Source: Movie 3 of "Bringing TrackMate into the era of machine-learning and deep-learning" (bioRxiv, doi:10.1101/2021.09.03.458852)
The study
The authors present a new version of TrackMate, a Fiji plugin for tracking objects in microscopy images, which can use machine-learning and deep-learning segmentation tools as detectors, and try it on a range of bio-imaging data.

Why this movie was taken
It is an example of tracking objects in one channel while measuring intensity in another. MDA-MB-231 human breast cancer cells stably expressing an ERK activity reporter (ERK-KTR, tagged with Clover/GFP) were filmed live by widefield fluorescence; no drug treatment is mentioned. Left: SiR-DNA (magenta), nuclei. Middle: ERK-KTR (green); this type of reporter moves between nucleus and cytoplasm, and is more nuclear when ERK activity is low. Right: nuclear outlines detected by StarDist and local tracks over the green channel; colour indicates track ID, not activity. Only tracks of cells that stay in view throughout are displayed. Track lines are already drawn in the first frame. Clock in h:min, 00:00 to 17:25; 210 frames, so about 5 min apart. Scale bar 250 µm.

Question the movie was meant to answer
How do individual cells move, and how does the ERK reporter signal in their nuclei behave over time?

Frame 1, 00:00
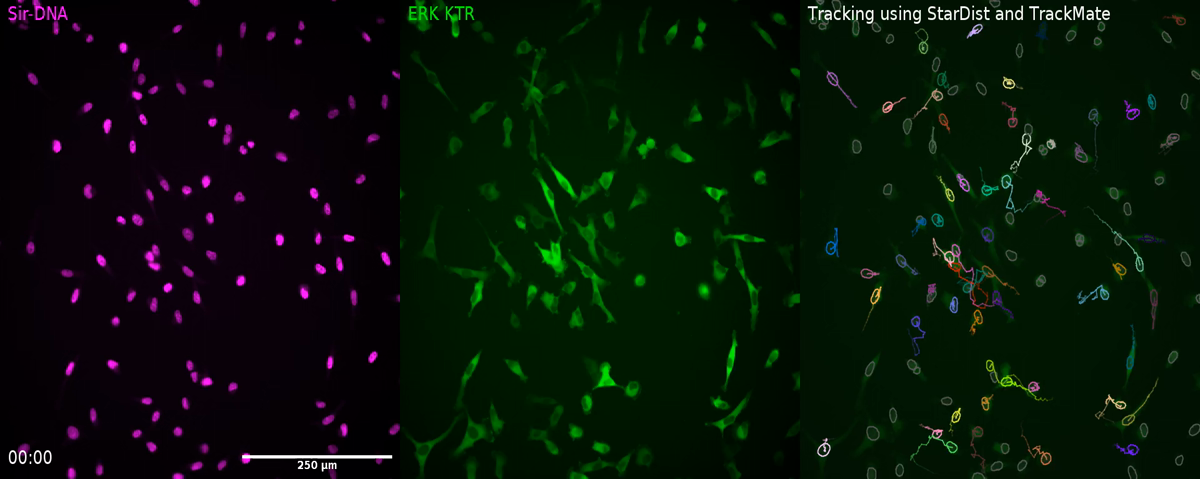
These are MDA-MB-231 breast cancer cells, a mesenchymal-like line that moves mostly as single cells, pushing out actin-driven protrusions at the front and retracting the rear. From other work, the line carries activating KRAS and BRAF mutations, which feed the RAF-MEK-ERK cascade and keep ERK signalling high, though its level can still vary between cells and over time. ERK-KTR reports this kinase activity by location: active ERK phosphorylates the reporter, which weakens its nuclear import and favours export; when ERK activity falls, phosphatases reverse this and the reporter returns to the nucleus within minutes. SiR-DNA marks each nucleus, so the experiment can follow a cell's path and its nuclear reporter level together.

At the start, the cells are sparse and mostly separate. Many are spindle-shaped or have several protrusions, a polarised form suited to migration, while a few are compact and round, perhaps weakly spread or near division. In many spread cells the nucleus is dimmer than the surrounding cytoplasm, consistent with appreciable ERK activity. Others look more even, but in thick, rounded cells widefield blur from cytoplasm above and below the nucleus could hide exclusion. Overall brightness differs widely between cells, probably reflecting reporter expression and cell thickness, so the nucleus-to-cytoplasm contrast is the better guide to ERK. The drawn tracks already include later positions, so they are not evidence of movement yet.

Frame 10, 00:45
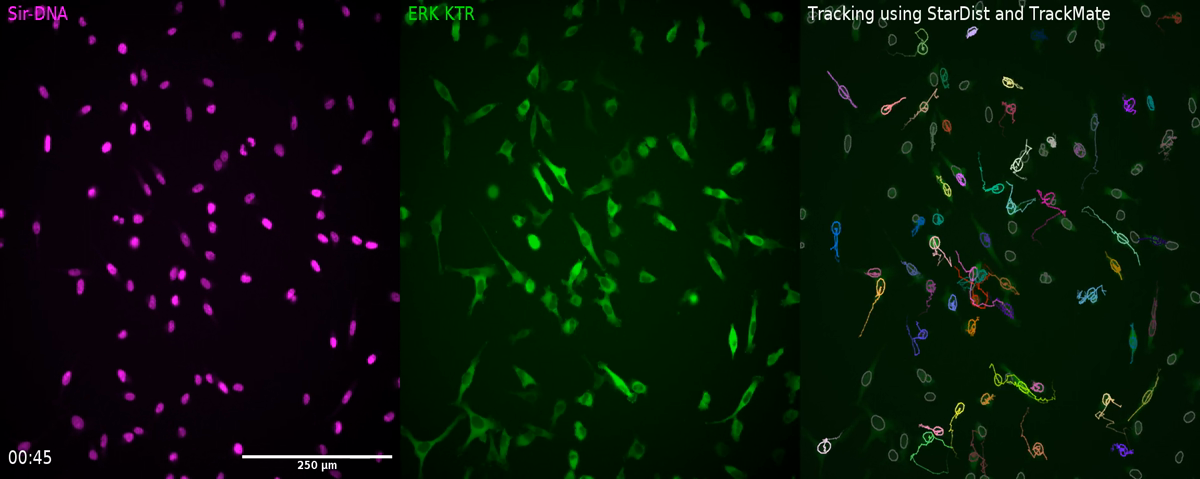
The cells are migrating individually, remodelling their shape within minutes as protrusion, adhesion and rear contraction compete. A three-pointed cell in the lower middle collapses into a single-axis spindle in about 10 minutes, probably because one protrusion outcompetes the others. To the right, a compact cell elongates and moves tens of micrometres, while a very stretched neighbour loses its long, thin extension and shortens, as expected when adhesions release and actomyosin pulls in the tail. In the central cluster, tightly packed cells separate; one crawls away, then draws in its protrusions and becomes a bright oval. Its brightness probably reflects greater thickness rather than more reporter, and its DNA shows no clear chromosome condensation or division.

Many spread cells keep a nucleus dimmer than their cytoplasm, so ERK activity probably remains substantial, with no obvious population-wide shift. In the rounding cell, reporter location is hard to judge because of out-of-focus cytoplasm. Moving nuclei now confirm real migration.

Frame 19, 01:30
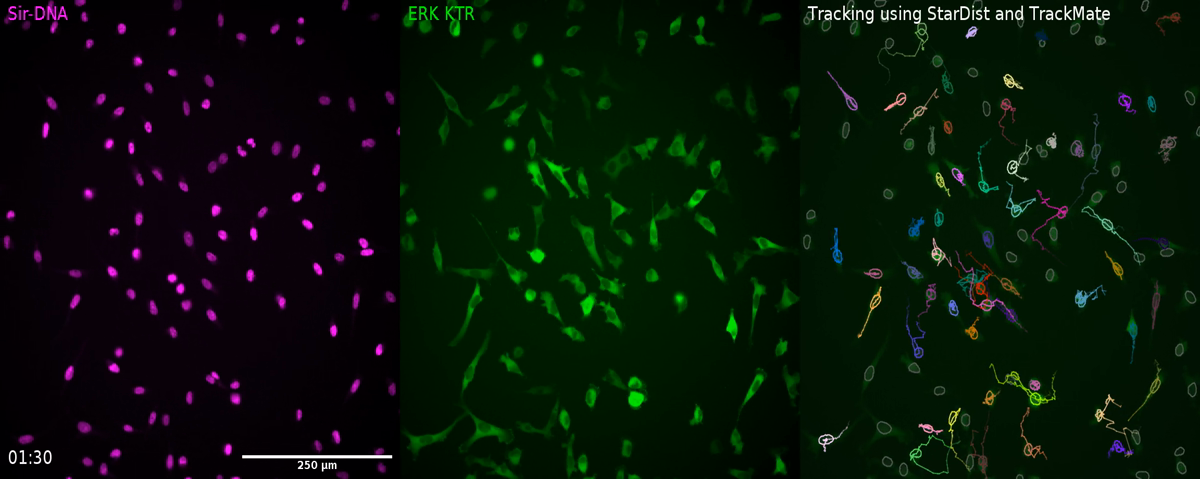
The cells keep migrating by cycles of extension and contraction, most clearly in the lower middle. There, a spindle cell roughly 80-90 µm long presses against a compact neighbour, keeps its stretched form until about 01:00, then draws in its rear over the next 15 to 20 minutes. By 01:30 it is a bright, compact body about 25-30 µm across, lying just past that neighbour. This probably reflects rear adhesions releasing while actomyosin pulls the body forward; contact may have helped stall its front, but one encounter cannot show that.

Other rounding looks mitotic. Left of the centre, a cell that became a smooth sphere by about 00:40 stays spherical. Above it, a second rounds by 01:10 and a third, near the top, loses its reporter-poor nucleus and rounds between 01:20 and 01:30. All three hold still with compact, bright DNA, unlike the lower-middle cell, whose DNA shows no clear condensation.

In the central cluster, another cell stretches into a spindle by about 01:10, then shortens within 20 minutes, so compact shape can also be a transient phase of movement.

Several spread cells, including a long central spindle, retain a reporter-poor nucleus, consistent with sustained ERK activity.

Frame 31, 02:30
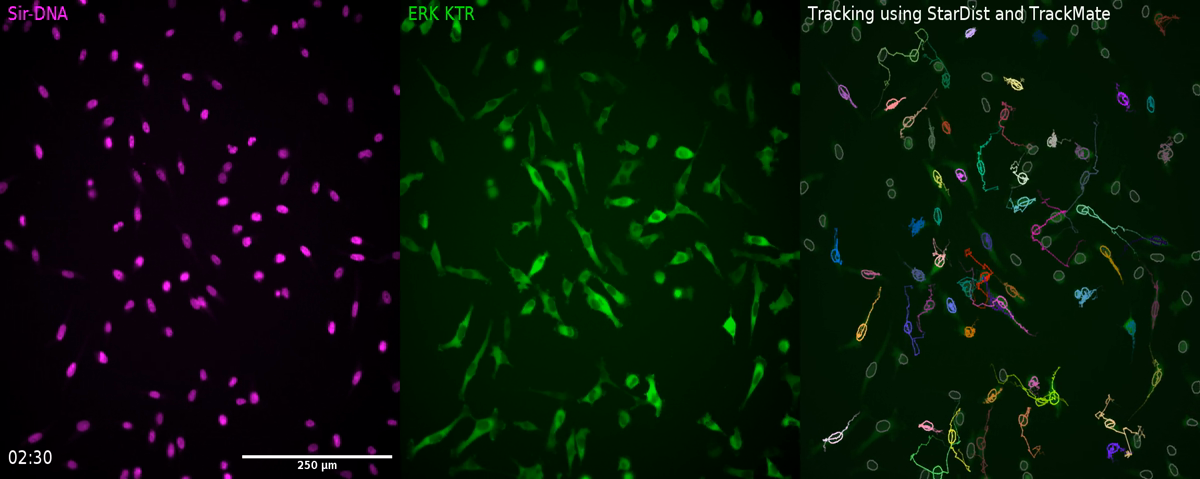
A first rounded cell completes division while its neighbours migrate. Left of the centre, the cell round since about 00:40 is single at 01:50 and is two bodies with separate, compact DNA masses by 02:00, so its rounding, held for some 80 minutes, was mitotic. The daughters stay compact and close together through 02:30. The two spheres above it remain single.

Elsewhere rounding again proves reversible. The bright cell that rounded up in the lower middle starts flattening by 01:40 and is a multi-pointed spread cell by 02:00, then narrows. It shows no division, which argues against mitosis there; a reporter-poor nucleus becomes visible as it thins, supporting thickness as the cause of its earlier brightness.

Right of the central cluster, a cell with a long thin tail draws it in by about 01:50 as its body advances. It touches a compact neighbour around 02:00-02:10, then moves away by 02:30; contact-induced repolarisation or a spontaneous turn could explain this.

Nuclei stay darker than cytoplasm in many spread cells, including the tailed cell after contact, so ERK activity probably persists through these shape changes.

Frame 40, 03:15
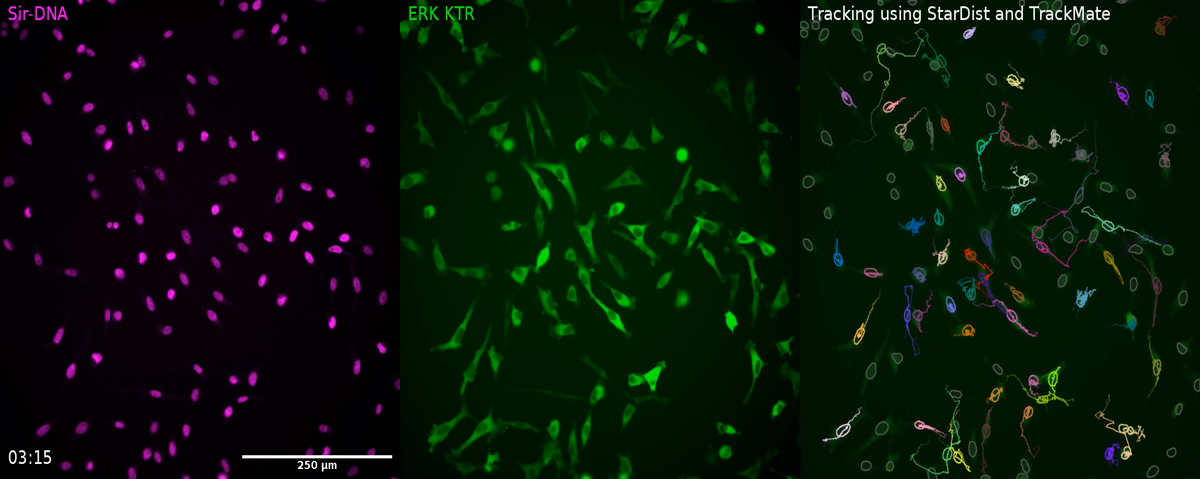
Neighbouring cells pull apart here while others cycle through shapes without travelling far. In the central group, two touching spindle cells separate as the lower one advances away. A thin cellular strand still links them at 03:10-03:15, probably a rear process that has not released its adhesion; these frames cannot show whether the two cytoplasms are joined.

On the right, a bright cell stretches into a fine-tipped spindle by about 02:40-02:50, then shortens almost in place, suggesting that opposing protrusions compete without either establishing a lasting front. The lower-middle cell that had narrowed broadens again into a triangle touching its compact neighbour.

Above the centre, a compact cell spreads into several points by 03:10 with a clearly reporter-poor nucleus, consistent with sustained ERK activity; no population-wide shift appears. Farther up and right, a cell rounds by 02:50 and stays round through 03:15, making mitotic entry possible, but no chromosome separation is visible.

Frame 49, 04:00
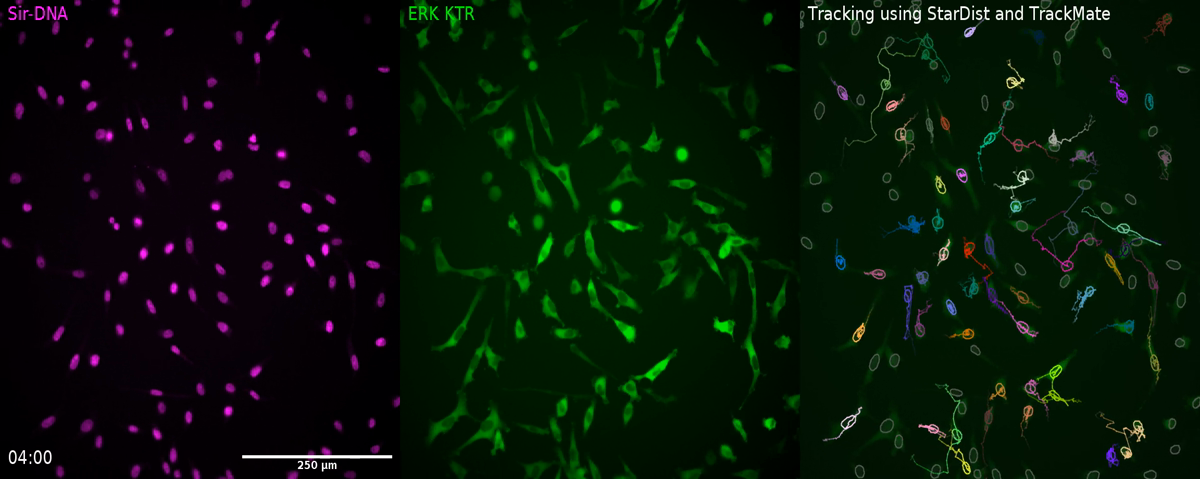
Rounded cells accumulate and one near the top divides, while neighbours keep migrating. That top cell has been round since 01:30 with its DNA in a narrow bar, as expected of a metaphase plate; the DNA is single at 03:20, in two masses by 03:30, and two round daughters are clear by 04:00, after about two hours of rounding. A thin cell crawling over it blurs the furrowing itself.

Near the centre, a bright oval cell that still has a reporter-poor nucleus at 03:15 becomes a smooth sphere by 03:30 and holds that form to 04:00; a dim spindle to its left rounds by about 03:40. The cell above and to the right has been round for over an hour. Such persistent rounding fits mitotic cortical tension and adhesion loss. If the nuclear envelope has broken down, nuclear KTR no longer reports ERK.

The lower-middle triangle stretches into a spindle by 03:40, extending away from its compact neighbour, which then spreads into points. On the right, two elongated cells come to lie end to end. The central spindles' strand persists through 04:00, suggesting a slowly released tether. Reporter-poor nuclei in these spread cells suggest ERK activity continues.

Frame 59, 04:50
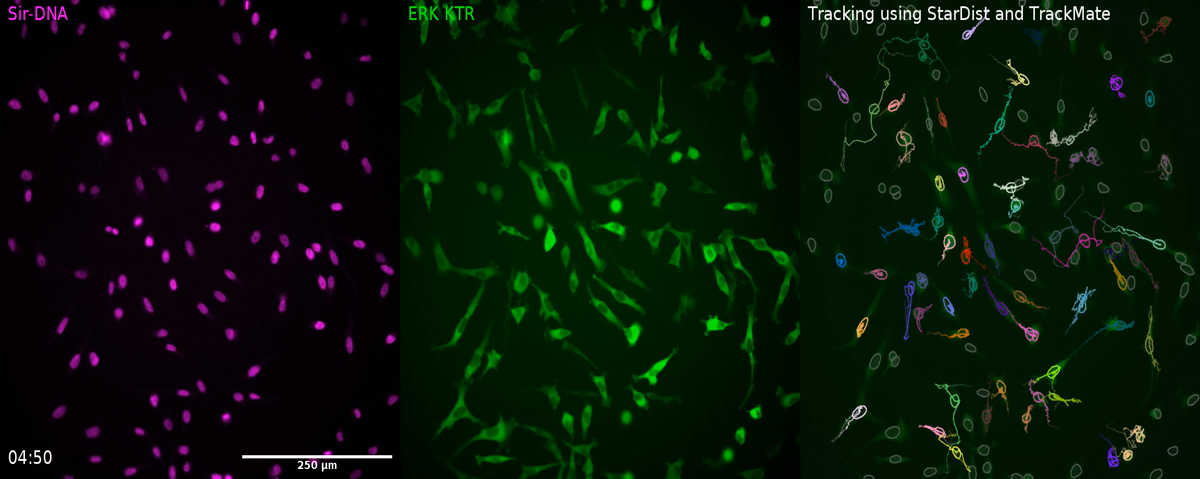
Another rounded cell divides, again supporting persistent rounding as a mark of mitosis here. The sphere above and to the right of the centre is still single at 04:10. By 04:15 two touching round bodies replace it, with two DNA masses, so chromosome separation and furrowing probably took only minutes after more than an hour of rounding. The daughters remain compact and close together at 04:50. Their reporter location is unreadable at this thickness.

The two central spheres stay round without dividing, probably held before anaphase, and a spindle near the bottom also rounds by 04:40. By contrast, the bright cell just below the central sphere bunches up by 04:35 and has stretched again by 04:50, a migratory contraction.

On the right, the end-to-end pair draws apart, leaving a thinning strand between them. The lower-middle spindle shortens and pushes out a side lobe. Reporter-poor nuclei in many spread cells suggest ERK stays active through these movements.

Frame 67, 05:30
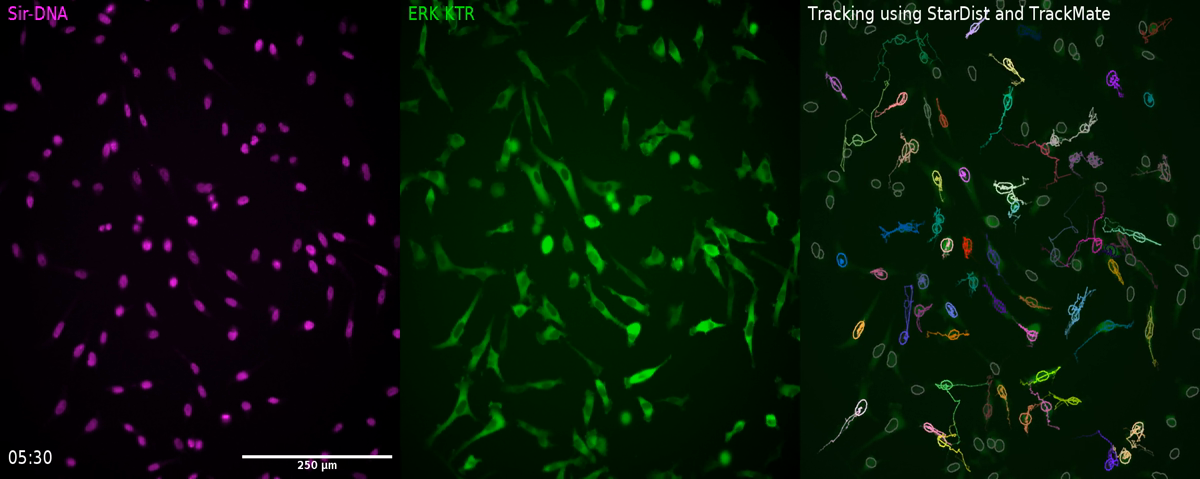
Both central spheres complete division almost together, supporting the suggestion that they were held before anaphase. Each is single through 05:15; by 05:20 two touching round bodies with separate DNA masses replace each one. Chromosome separation and furrowing therefore took about 5 minutes, after nearly two hours of rounding in the bright cell and about 100 minutes in the dimmer one to its left. The round cell near the bottom shows no split, so its division remains only probable.

Two bright cells beside the new daughters shorten into smooth ovals by 05:30; either mitotic entry or migratory contraction could explain this. Farther right, a triangular cell withdraws its points by 05:15 and then becomes small and knobbly, probably blebbing under cortical contraction, though early death is possible. The bright, many-pointed cell below it becomes a tailed spindle, as if one axis has won.

The lower partner of the end-to-end pair draws in much of its trailing process by 05:25. Spread cells with dim nuclei remain common, consistent with sustained ERK activity; the reporter cannot be read reliably in the new daughters.

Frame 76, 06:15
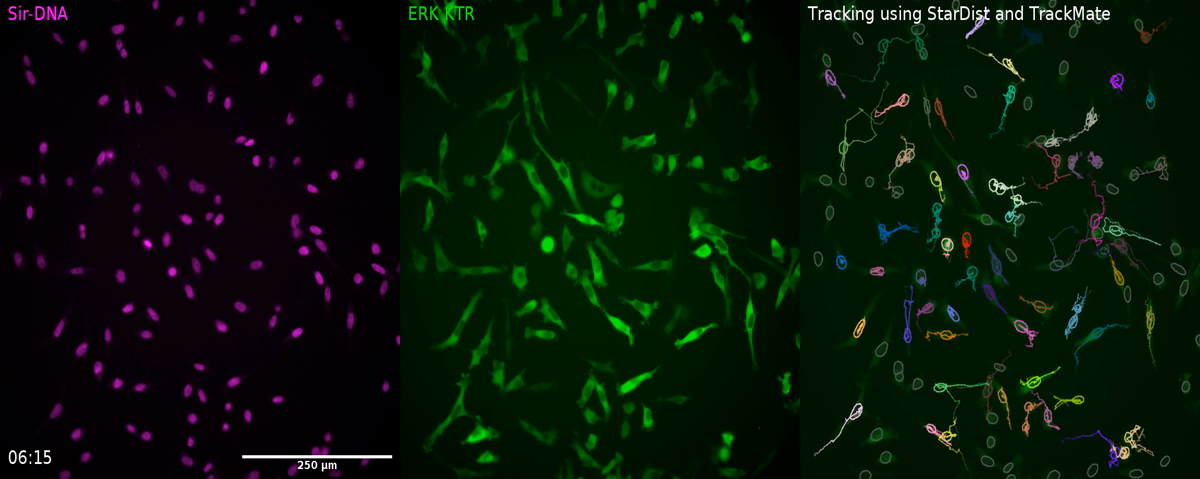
One more rounded cell completes division. Near the bottom, the round cell is still single at 05:30, elongates by 05:40 and becomes two small bodies by about 05:45, which then move slightly apart. To the left of the centre, the daughters of the dim sphere separate further by 06:10, probably as the bridge between them narrows. The central daughters remain compact almost an hour after splitting, with little respreading.

The two bright ovals take different paths. One stretches into a spindle by 05:40 and shows a reporter-poor nucleus, favouring migratory contraction; the other stays spherical through 06:15, probably in mitosis. The knobbly cell on the right elongates and joins its neighbours, weakening the early-death alternative, although overlap obscures its identity.

Lower down, a club-shaped cell flares its front, then narrows into a spindle by 06:00 as one protrusion probably wins. Dim nuclei in spread cells still suggest substantial ERK activity.

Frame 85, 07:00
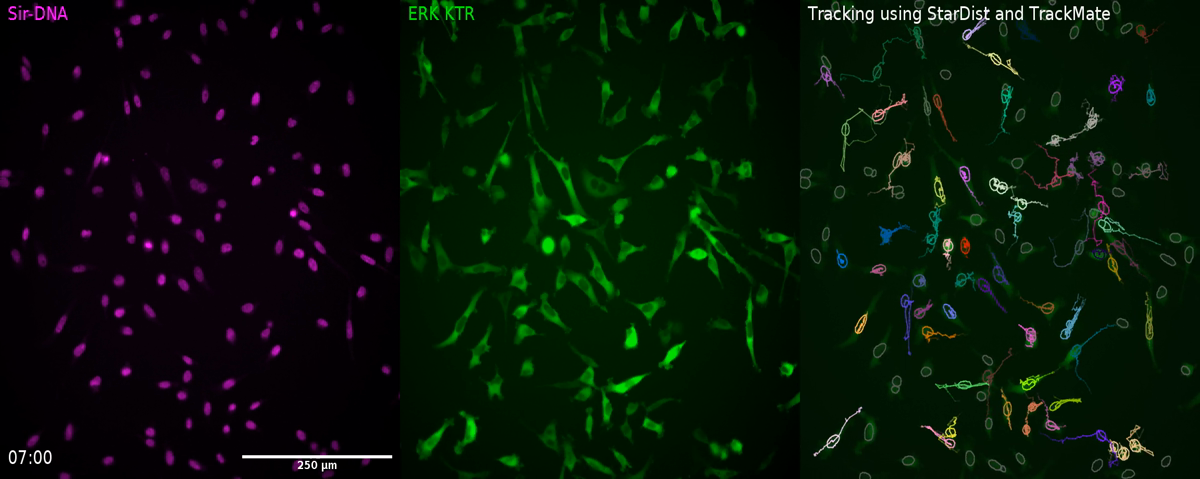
Migration continues while one cell stays held in probable mitosis. The bright sphere near the centre, compact since 05:30, keeps its rounded form and bright, condensed-looking DNA to 07:00 without splitting, plausible given the earlier two-hour rounding. To its right, two compact cells, probably the 05:20 daughters, remain small and rounded, while their immediate neighbour spreads into points and moves off. Above them, a large, thin cell contains two reporter-poor nuclei. The same two nuclei have stayed side by side since about 00:10, through every change in its outline, so it is very probably one binucleate cell, perhaps from a cytokinesis that failed before filming; chance overlap would hardly last so long.

Below the centre, a bright spindle draws into a wedge by 06:40 and stays compact, probably a contractile phase. Two spindles farther down meet tip to tip around 06:45-06:50 and separate by 07:00, compatible with contact-triggered retraction but not proof of it. In the right-hand cluster, a small bright body carries compact, bright DNA, so mitosis or death is possible.

Spread cells retain dim nuclei, consistent with sustained ERK activity.

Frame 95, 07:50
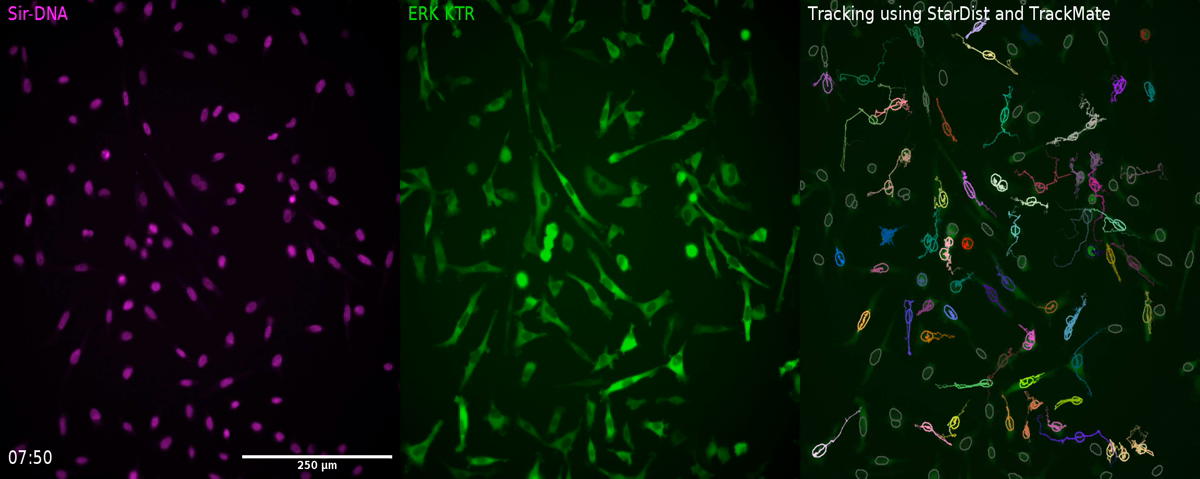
The cell held in probable mitosis now divides, confirming that reading. The bright central sphere is single through 07:15 and two-lobed by 07:20, so cleavage took about 5 minutes after nearly two hours of rounding. By 07:50 the daughters touch the bright cell above them, which contracted from a spindle by 07:10; its brief angular outline at 07:35 leaves migratory contraction as likely as mitosis.

Another long-rounded cell takes a different route. Above and left of the centre, a sphere round since 01:10 with compact, bright DNA is still single at 07:10, then grows points by 07:30 without dividing. Exit from mitosis without chromosome segregation, called slippage, would explain this.

Two more cells probably approach division. One below and left of the daughters loses its points and is a smooth sphere by 07:35, with bright, compact DNA by 07:50; another on the right rounds over the same period. Neither splits.

Elsewhere, a triangular cell right of the centre stretches by 07:35, then collapses into a compact body within 15 minutes. Below, a bright spindle contracts, then spreads three points. The binucleate cell and many other spread cells keep dim nuclei, consistent with sustained ERK activity.

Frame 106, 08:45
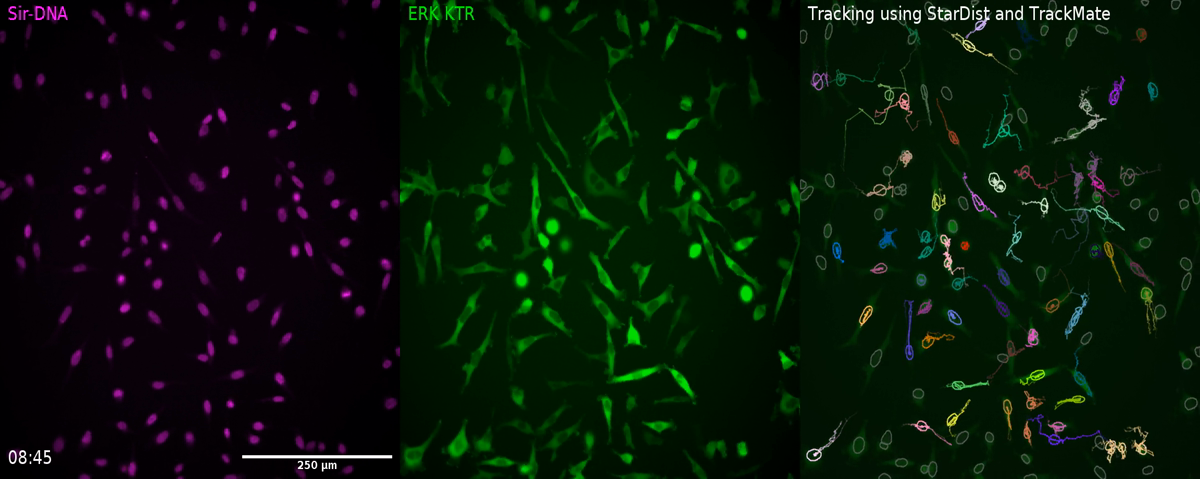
The newest daughters leave their compact post-mitotic state and begin spreading. They pull apart by 08:20, about an hour after cleavage, and have pointed edges by 08:35, probably as adhesions and protrusions return. The bright cell above them instead becomes a smooth sphere by 08:45; mitotic entry or another contraction could explain this.

Beside this group, a small cell loses its visible reporter-poor nucleus as it rounds by 08:10, and its DNA shrinks to a small, bright mass by 08:20. Mitotic entry is likely, but a dying nucleus condenses too; either way the loss of nuclear contrast need not mean falling ERK activity. A spindle farther right shortens between 08:25 and 08:35 into a round cell with bright DNA, probably entering mitosis, whereas the two spheres rounded by 07:50 remain unsplit.

Migratory contraction again proves reversible: the compact cell right of the centre spreads into points by 08:35. Below, a three-pointed bright cell becomes a spindle, probably as one axis wins. Reporter-poor nuclei persist in spread cells, consistent with sustained ERK activity.

